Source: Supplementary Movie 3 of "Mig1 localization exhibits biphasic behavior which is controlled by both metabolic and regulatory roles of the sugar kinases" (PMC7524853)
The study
The authors film living budding yeast (Saccharomyces cerevisiae) in a microfluidic chip at 30 °C, switch the carbon source, and test how the sugar kinases Hxk1, Hxk2 and Glk1 affect the transcriptional repressor Mig1.

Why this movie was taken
Hxk1∆hxk2∆ cells overexpress Hxk2 from a plasmid that also makes mAmetrine from a similar cassette, as an indicator of expression level. Medium goes from 510 mM ethanol to 220 mM mannose and back to ethanol. Panels, left to right: out-of-focus brightfield; Mig1-GFP (green); Nrd1-mCherry (red; Nrd1 is a nuclear protein, presumably the nuclear marker); overlay of these three; mAmetrine (cyan), imaged only every fourth time point. The printed clock runs 0 to 840 min. The legend puts the shifts at 0 and 720 min, but frame count and methods (30 min intervals before the shift, 5 min after) suggest mannose arrives near 240 min on this clock; unsure. No scale bar.

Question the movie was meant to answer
How do Hxk2-overexpressing cells, and their Mig1-GFP, behave across the medium changes, and does this vary with mAmetrine level?

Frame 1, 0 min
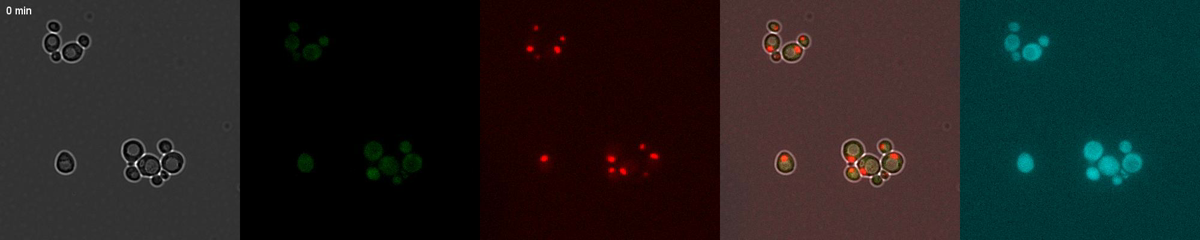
These budding yeast link sugar uptake to gene repression through Mig1. From other work, without a preferred sugar the kinase Snf1 phosphorylates Mig1 and keeps it mostly cytoplasmic. When glucose or a similar sugar arrives, the phosphatase Glc7-Reg1 reverses this, and Mig1 enters the nucleus to shut down genes for alternative carbon sources. Hexokinases phosphorylate incoming sugar, and Hxk2 has also been proposed to act in the nucleus with Mig1. Here plasmid-borne Hxk2 replaces the deleted Hxk1 and Hxk2, while Glk1, which can also phosphorylate mannose, presumably remains. The mannose shift will test how excess Hxk2 shapes Mig1's entry, its persistence there and growth.

The cells now appear to be in the derepressed, ethanol-fed state. Mig1-GFP is faint and spread through each cell, with no accumulation at the compact Nrd1-mCherry nuclei, as expected if Snf1 is active. Small cells attached to larger ones suggest budding, though one frame cannot show growth. All clearly resolved cells contain mAmetrine, so the plasmid is probably expressed throughout, with modest differences between cells; the dimmer centre of one large cell is probably its vacuole. mAmetrine only indicates Hxk2 level indirectly, and its emission could add slightly to the diffuse green signal.

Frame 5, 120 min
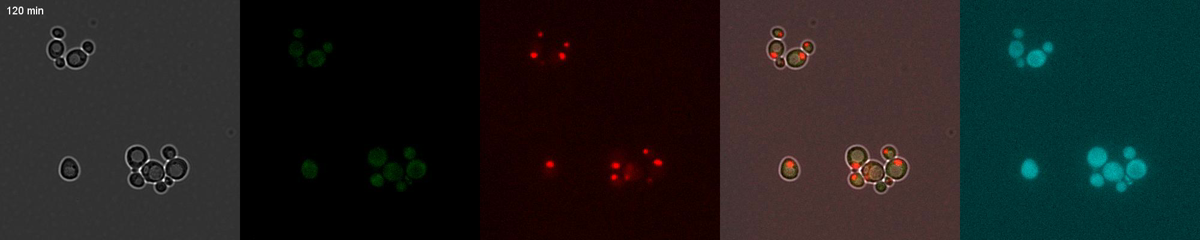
The cells remain in a slow, derepressed state on ethanol, with no new buds and only a few per cent more area over two hours. The small attached cells have barely grown, which weakens my earlier hint of active budding. Several already have their own Nrd1-mCherry nucleus and are probably daughters that have not separated. The small cell below the central cell of the larger group has none, and the smaller group's lower-left small cell shows at most a dim one, so these may be buds stalled before nuclear division. Respiratory growth on ethanol is slow, and recent loading or the high ethanol concentration may slow it further.

Mig1-GFP stays faint and diffuse, with no enrichment at the nuclei, so excess Hxk2 alone does not visibly drive Mig1 inward without a preferred sugar. In other yeast experiments Mig1 enters within minutes of sugar addition, so this quiet interval fits mannose arriving later, near 240 min, though a failed response could look the same.

The central cell's nucleus is the one that moves. It stretches toward the nucleus-free small neighbour at 60 min, rounds up again by 90 min and is blurred at 120 min. It may be preparing to divide, although leaving the focal plane could also blur it. mAmetrine levels stay similar, suggesting stable plasmid expression.

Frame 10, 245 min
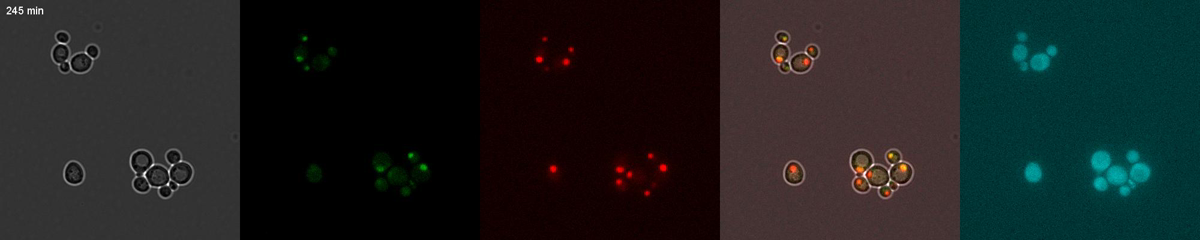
Mannose has probably just reached the cells. Mig1-GFP stays diffuse through 240 min, then within five minutes gathers into Nrd1-mCherry nuclei in several cells, while Nrd1 itself barely changes. This speed fits relocation of existing protein, presumably through Mig1 dephosphorylation, rather than new synthesis, and it supports the later shift time. So Hxk2-overexpressing cells can still respond.

The response is uneven. Mig1 becomes about 4 to 7 times brighter in the nucleus than across the cell in the upper and left cells of the smaller group and, in the larger group, in the upper-left large cell, the rightmost large cell and its small upper neighbour. The smaller group's lower-left small cell responds about twofold. Entry is weak in the smaller group's right-hand pair and the larger group's lower-left cell, and negligible in the solitary and central cells. More mAmetrine does not mean more entry: the smaller group's responders are dimmer in mAmetrine than its weakly responding right-hand cells, although small cells look dimmer partly because they are thin.

Between 120 and 180 min, still on ethanol, the central cell completed nuclear division. Nrd1 formed a bridge into the small cell below at 150 min and two separate nuclei by 180 min. The cell cycle was therefore slow but not stopped before mannose.

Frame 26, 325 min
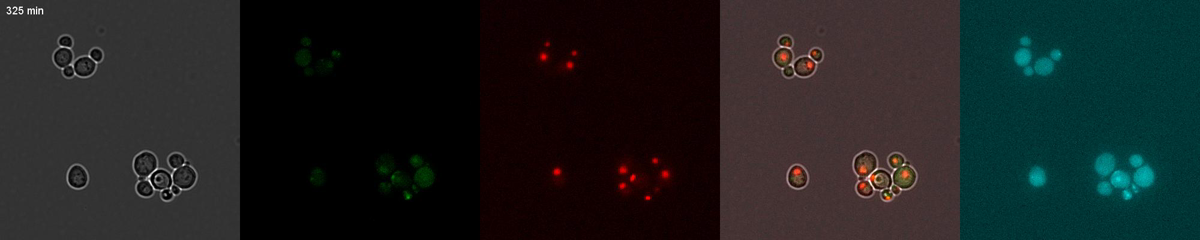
The first Mig1 response to mannose is transient, and each cell ends it at its own time. Nuclear Mig1-GFP clears from the rightmost large cell by 260 min, after only about 15 min, and from the smaller group's left cell and the upper neighbour of the rightmost cell around 290 min. The smaller group's top cell takes until about 320 min. The upper-left large cell does the opposite at first: its nuclear Mig1 keeps rising until about 295 min and is weakening but still present at 325 min. Nrd1-mCherry still marks the nuclei, so the repressor has moved out, presumably by Snf1 rephosphorylation and export. Excess Hxk2 evidently does not hold Mig1 in the nucleus; in the study's wild-type movie Mig1 is still nuclear at this time. One guess is that rapid mannose phosphorylation drains ATP and reactivates Snf1, since ADP protects Snf1 from dephosphorylation [PMC3241989].

Two cells fail abruptly. Between 290 and 295 min the central cell of the larger group and the small cell below it both change brightfield contrast, and the central cell shrinks slightly. Their bright Mig1-GFP patches overlap mAmetrine patches, so they may be bleed-through or autofluorescence. The first cell to expel Mig1 is also the first near renewed growth: a tiny bud appears between the rightmost large cell and its upper neighbour at about 320 min.

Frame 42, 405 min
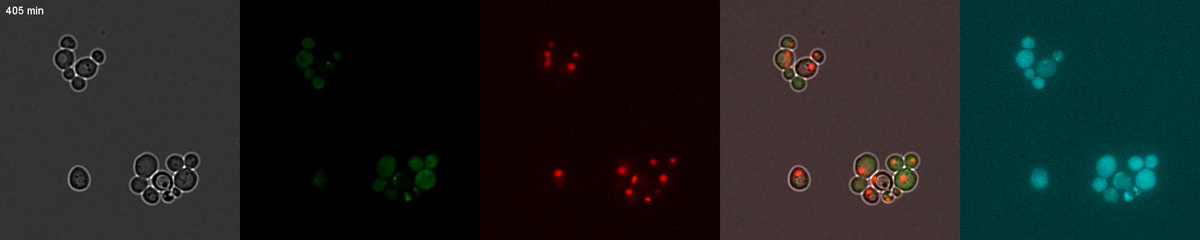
Several cells are now growing on mannose as Mig1 leaves their nuclei. The tiny bud beside the rightmost large cell enlarges quickly. From about 335 min a small dark nub at the lower tip of the upper-left large cell also swells; it was already there on ethanol, so it may be a stalled bud restarting. That cell was the slowest to expel Mig1, which fades from its nucleus only by about 355 min. A third bud appears below the smaller group's lower-left small cell at about 355 min.

Nuclear division follows. The rightmost large cell pushes its Nrd1-mCherry nucleus into the new bud at 380 min and has two separate nuclei by 390 min, identifying it as the mother. In the smaller group's left cell, Nrd1 lengthens into a rod at 400 min and is beaded by 405 min, as expected in anaphase.

Sustained nuclear Mig1 is therefore not required for this growth. Budding also makes lasting ATP depletion unlikely in these cells, though a brief drop could have expelled Mig1.

The solitary cell and the smaller group's right-hand pair do not bud. The central cell loses much mAmetrine without budding, suggesting leakage or degradation rather than dilution, and the smaller group's right-hand large cell also dims. Growing cells mostly keep strong mAmetrine now, but low signal could be a consequence of poor health.

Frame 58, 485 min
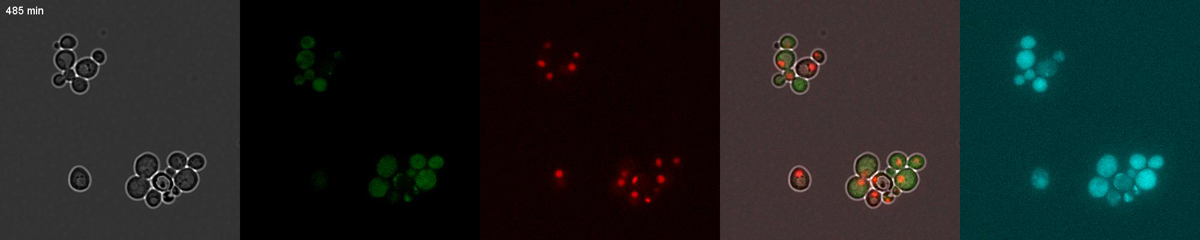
The growing cells now complete nuclear divisions and start new buds, so mannose is sustaining repeated growth. In the smaller group, the left cell's elongated Nrd1-mCherry nucleus separates by 415 min into one nucleus in the mother and one in the small cell below. That small cell was therefore a bud stalled before nuclear division, now restarted by mannose. It already carries the bud that appeared at 355 min, which grows and becomes rich in mAmetrine without a clear nucleus of its own, and it starts another about 445 min. The upper cell buds around 465 min. In the larger group, the upper-left cell's nucleus divides at about 475 min and supplies the left-edge bud, confirming their mother-bud link; a small inner bud also appears beside the rightmost large cell at about 475 min.

Mig1-GFP stays diffuse, without nuclear gathering in these growing cells. It brightens slightly, but so does mAmetrine, so bleed-through may contribute. Rising mAmetrine suggests synthesis is outpacing dilution.

The solitary cell, the smaller group's right-hand large cell and the larger group's bottom cell lose mAmetrine without obvious growth. Present mAmetrine now separates growers from non-growers, but the ethanol-phase level did not: the cells that later grew started no brighter, if anything dimmer. Loss of mAmetrine therefore looks like a result of failing on mannose rather than a sign of too little Hxk2.

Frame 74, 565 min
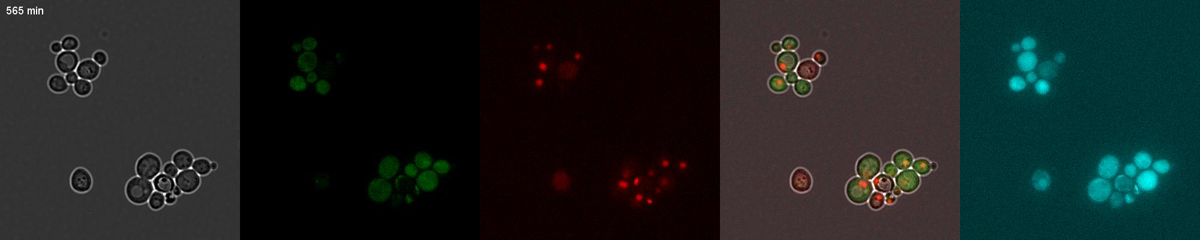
Two low-mAmetrine cells that never budded now lose nuclear integrity, so they are probably dying. Nrd1-mCherry spreads through the solitary cell between 495 and 500 min, then through the smaller group's right-hand large cell between 535 and 540 min. Each change is complete within five minutes and neither cell regains a compact nucleus, which argues against a brief focus shift; yeast mitosis is closed, so division should not release Nrd1 this way. A sudden leak through the nuclear envelope is likely. Both cells keep an outline and some mAmetrine, so they have not emptied out.

Meanwhile the growing cells keep dividing. In the smaller group, the small cell's nucleus passes into its enlarging lower-left bud between 510 and 520 min and no second spot remains behind, so that small cell now seems to lack a nucleus unless one lies out of focus. The large mother above also stretches its nucleus at 535 min, but it returns to one mass. The upper bud gains a Nrd1 spot by about 545 min. In the larger group, the inner bud beside the rightmost large cell gains one at about 520 min, and a new bud starts on the far-right cell at about 525 min.

Mig1-GFP remains diffuse in growing cells, so these divisions proceed without renewed nuclear Mig1.

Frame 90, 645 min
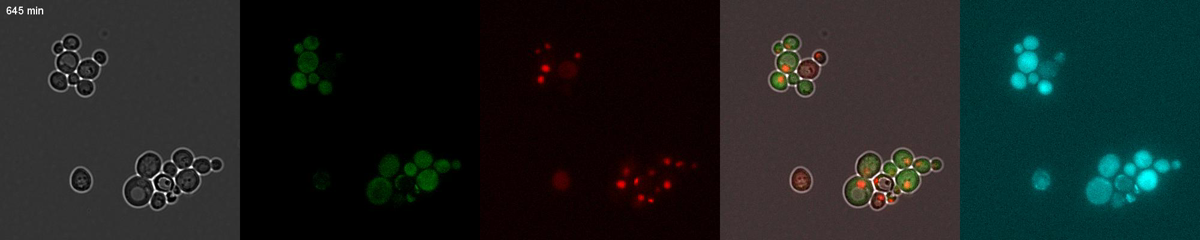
The surviving cells keep growing on mannose, but the two groups now differ. The larger group continues to add area at the same steady pace as before, about 10% in 80 min, while the smaller group gains only about 2%. I see no clear new buds. The far-right cell's bud enlarges steadily and receives a nucleus: Nrd1-mCherry reaches the neck at about 635 min and shows as separate spots in mother and bud by 645 min. The left-edge cell swells, and a rounded compartment inside it, probably its vacuole, becomes clearer and excludes Mig1-GFP, so part of the group's expansion is vacuolar.

Mig1 still does not gather in the nuclei of growing cells. After its brief entry, it has stayed out for roughly five hours while mannose is presumably present, suggesting a new steady state. The wild-type movie differs: there some growing cells still show bursts of nuclear Mig1 at these times.

In the solitary cell and the smaller group's right-hand large cell, Nrd1 remains dispersed, supporting irreversible nuclear failure. The small cell attached to the latter keeps a compact nucleus despite low mAmetrine, so low signal does not by itself mean death. The smaller group's large left cell gains mAmetrine, so at least this healthy cell still makes protein.

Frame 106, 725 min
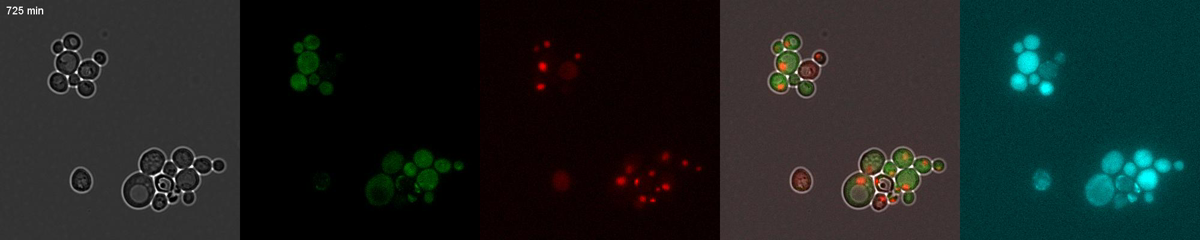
The rightmost large cell makes another bud on mannose: it first shows on its lower side at about 655 to 665 min and has grown to an obvious mAmetrine-containing bud by 725 min, though it has no nucleus yet. Ethanol has probably been back for only about five minutes. The larger group has gained about another 10% in area since 645 min and the smaller group about 5%, so growth had not stopped before the switch. The left-edge cell contributes much of this, and its probable vacuole, outlined by Mig1-GFP, widens too.

Mig1-GFP stays diffuse with one weak exception. In the far-right bud, which received its nucleus near 645 min, it becomes slightly brighter over the Nrd1-mCherry spot at some times from about 680 min. mAmetrine does not peak there, so this is not simple bleed-through and may be partial nuclear Mig1 in a newborn cell. In the other cells Mig1 had already left the nuclei, so it cannot report the return to ethanol; growth and division may be the better readout.

mAmetrine stays high in the growing cells and rises in the smaller group's large left cell, though the brightest cells now reach the top of the display. The two cells with dispersed Nrd1 show no recovery but retain some mAmetrine, so nuclear failure has not led to complete loss of cell contents.

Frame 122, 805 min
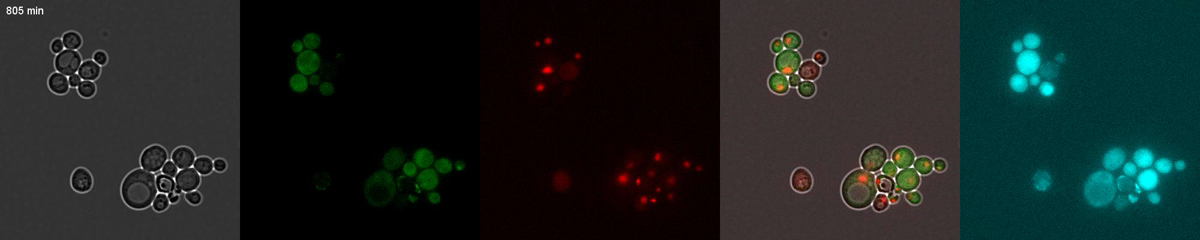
The surviving cells go on growing and complete a nuclear division after the probable return to ethanol. The rightmost large cell's Nrd1-mCherry nucleus stretches toward its newest bud at 735 min, and the bud has its own nuclear spot by 740 min. A cell cycle begun on mannose is thus finished about 20 min after the switch. That bud enlarges and shifts outward by 805 min. I see no clear new buds, so cells may be completing existing cycles without starting others, although budding was already infrequent on mannose. By 800 min the larger group has gained about 8% in area and the smaller group about 6% since 720 min, so there is no growth arrest.

The left-edge cell swells as its clear compartment widens, leaving Mig1-GFP in a thinner rim around a dark centre. This strengthens the vacuole reading: most of its enlargement is now probably vacuolar swelling rather than new cytoplasm.

Mig1-GFP otherwise stays diffuse, apart from the weak nuclear enrichment that persists in the far-right bud, so removing mannose triggers no general nuclear entry. The smaller group's large left cell still gains mAmetrine. The two cells with dispersed Nrd1 do not recover, so restoring ethanol does not reverse their damage.

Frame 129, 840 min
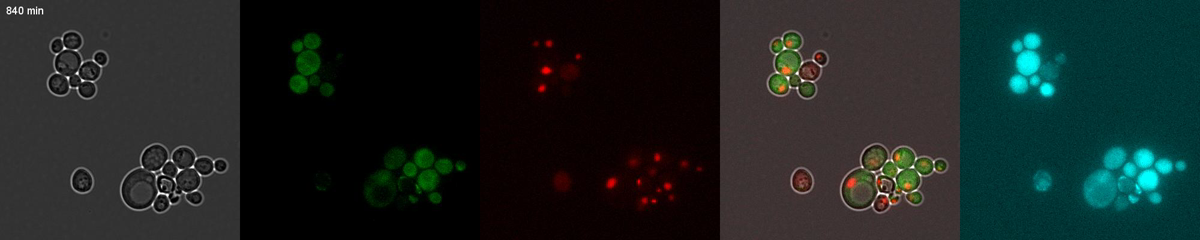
The left-edge cell's nucleus is moving around its vacuole rather than dividing. Nrd1-mCherry starts between vacuole and cell edge on the side facing the group, stretches by 830 min as it slides along the rim, then rounds up nearer the cell's outer side by 840 min. Only one spot results, and no bud is visible, so the stretch is probably mechanical squeezing by the swollen vacuole, perhaps with microtubule pulling. The rightmost large cell's nucleus sharpens while the upper-left cell's blurs, most likely small nuclear movements through the focal plane.

Otherwise the survivors expand slightly but start no new buds about two hours after the probable return to ethanol. Mig1-GFP stays diffuse except for its weak nuclear enrichment in the far-right bud, and the two cells with dispersed Nrd1 do not recover. Overall, cells overexpressing Hxk2 allowed a brief Mig1 entry and then growth on mannose without lasting nuclear Mig1. High mAmetrine accompanied growth late in the movie, but the survivors did not start brighter than the failures, so it followed fate rather than predicting it; with so few cells, any role of Hxk2 level remains unresolved.

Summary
Yeast couple sugar uptake to gene repression through Mig1, which from other work is held cytoplasmic by Snf1 phosphorylation and enters the nucleus when dephosphorylated. On ethanol (0 to 240 min), the Hxk2-overexpressing cells barely grew, though one completed nuclear division (150 to 180 min), and Mig1-GFP stayed diffuse. Between 240 and 245 min, probably when mannose arrived, Mig1 gathered in the Nrd1-mCherry nuclei of several cells, fast enough for relocation of existing protein. Each cell then expelled it at its own time, from 260 to about 355 min, presumably because Snf1 or another export route regained control. Two cells collapsed at 290 to 295 min. Others budded from about 320 min and divided their nuclei (380 to 645 min), so growth did not require sustained nuclear Mig1. Two non-growing cells suddenly released Nrd1 from the nucleus (495 to 500 and 535 to 540 min) and probably died. After the probable return to ethanol near 720 min, one bud begun at about 655 min received its nucleus (735 to 740 min) and the groups still expanded, but no clear new buds, general Mig1 re-entry or recovery of damaged cells followed by 840 min.

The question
The movie answers this partly. It shows clearly that Hxk2-overexpressing cells can respond to mannose with nuclear Mig1, lose it within 15 to about 110 min, and then bud. In the study's wild-type movie Mig1 stays nuclear past 405 min and cell area about quadruples between 240 and 720 min, against less than a doubling here, so the short response and weak growth are probably strain effects. Hxk1-overexpressing cells also lose Mig1 early in many cells, so neither looks specific to Hxk2. This favours a metabolic explanation over a nuclear role for Hxk2, which recent work disputes [PMC10228819]. The return to ethanol is nearly uninformative for Mig1, already out of almost all nuclei. mAmetrine on ethanol predicted neither strong Mig1 entry nor growth: later growers started no brighter, and on average slightly dimmer, than cells that failed. Only afterwards did growers brighten and failing cells dim. Few cells, display clipping, possible bleed-through, an inferred shift time and no matched control without Hxk2 limit the conclusion.

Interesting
1. The left-edge cell of the larger group, a nub already visible on ethanol that grew from about 335 min and received a nucleus near 475 min, became the largest cell in the field with one nucleus, a huge apparent vacuole and no visible bud. It may be blocked in the cell cycle while still swelling. The growth is certain, the block a guess. A vacuole dye with Whi5 and septin markers would test it.

2. In two cells, mAmetrine fell well before Nrd1 dispersed within a single five-minute step, while cell outlines persisted; two others collapsed at 290 to 295 min yet kept compact Nrd1. There may be two routes to failure on mannose. The timing is sure, the causes are not. A nuclear-pore marker, a free nuclear reporter and propidium iodide would separate envelope rupture from plasma membrane leakage.

3. The cell that expelled Mig1 first (by 260 min) budded first (about 320 min), and the last to expel it (about 355 min) restarted its nub only as Mig1 faded. Overcoming an early energy imbalance could set both; in other work some yeast cells fail to start glycolysis in balance, with low ATP and pH [PMC5349229]. The order in these two cells is clear, the mechanism speculative. ATP and pH sensors imaged with Mig1 would test it.

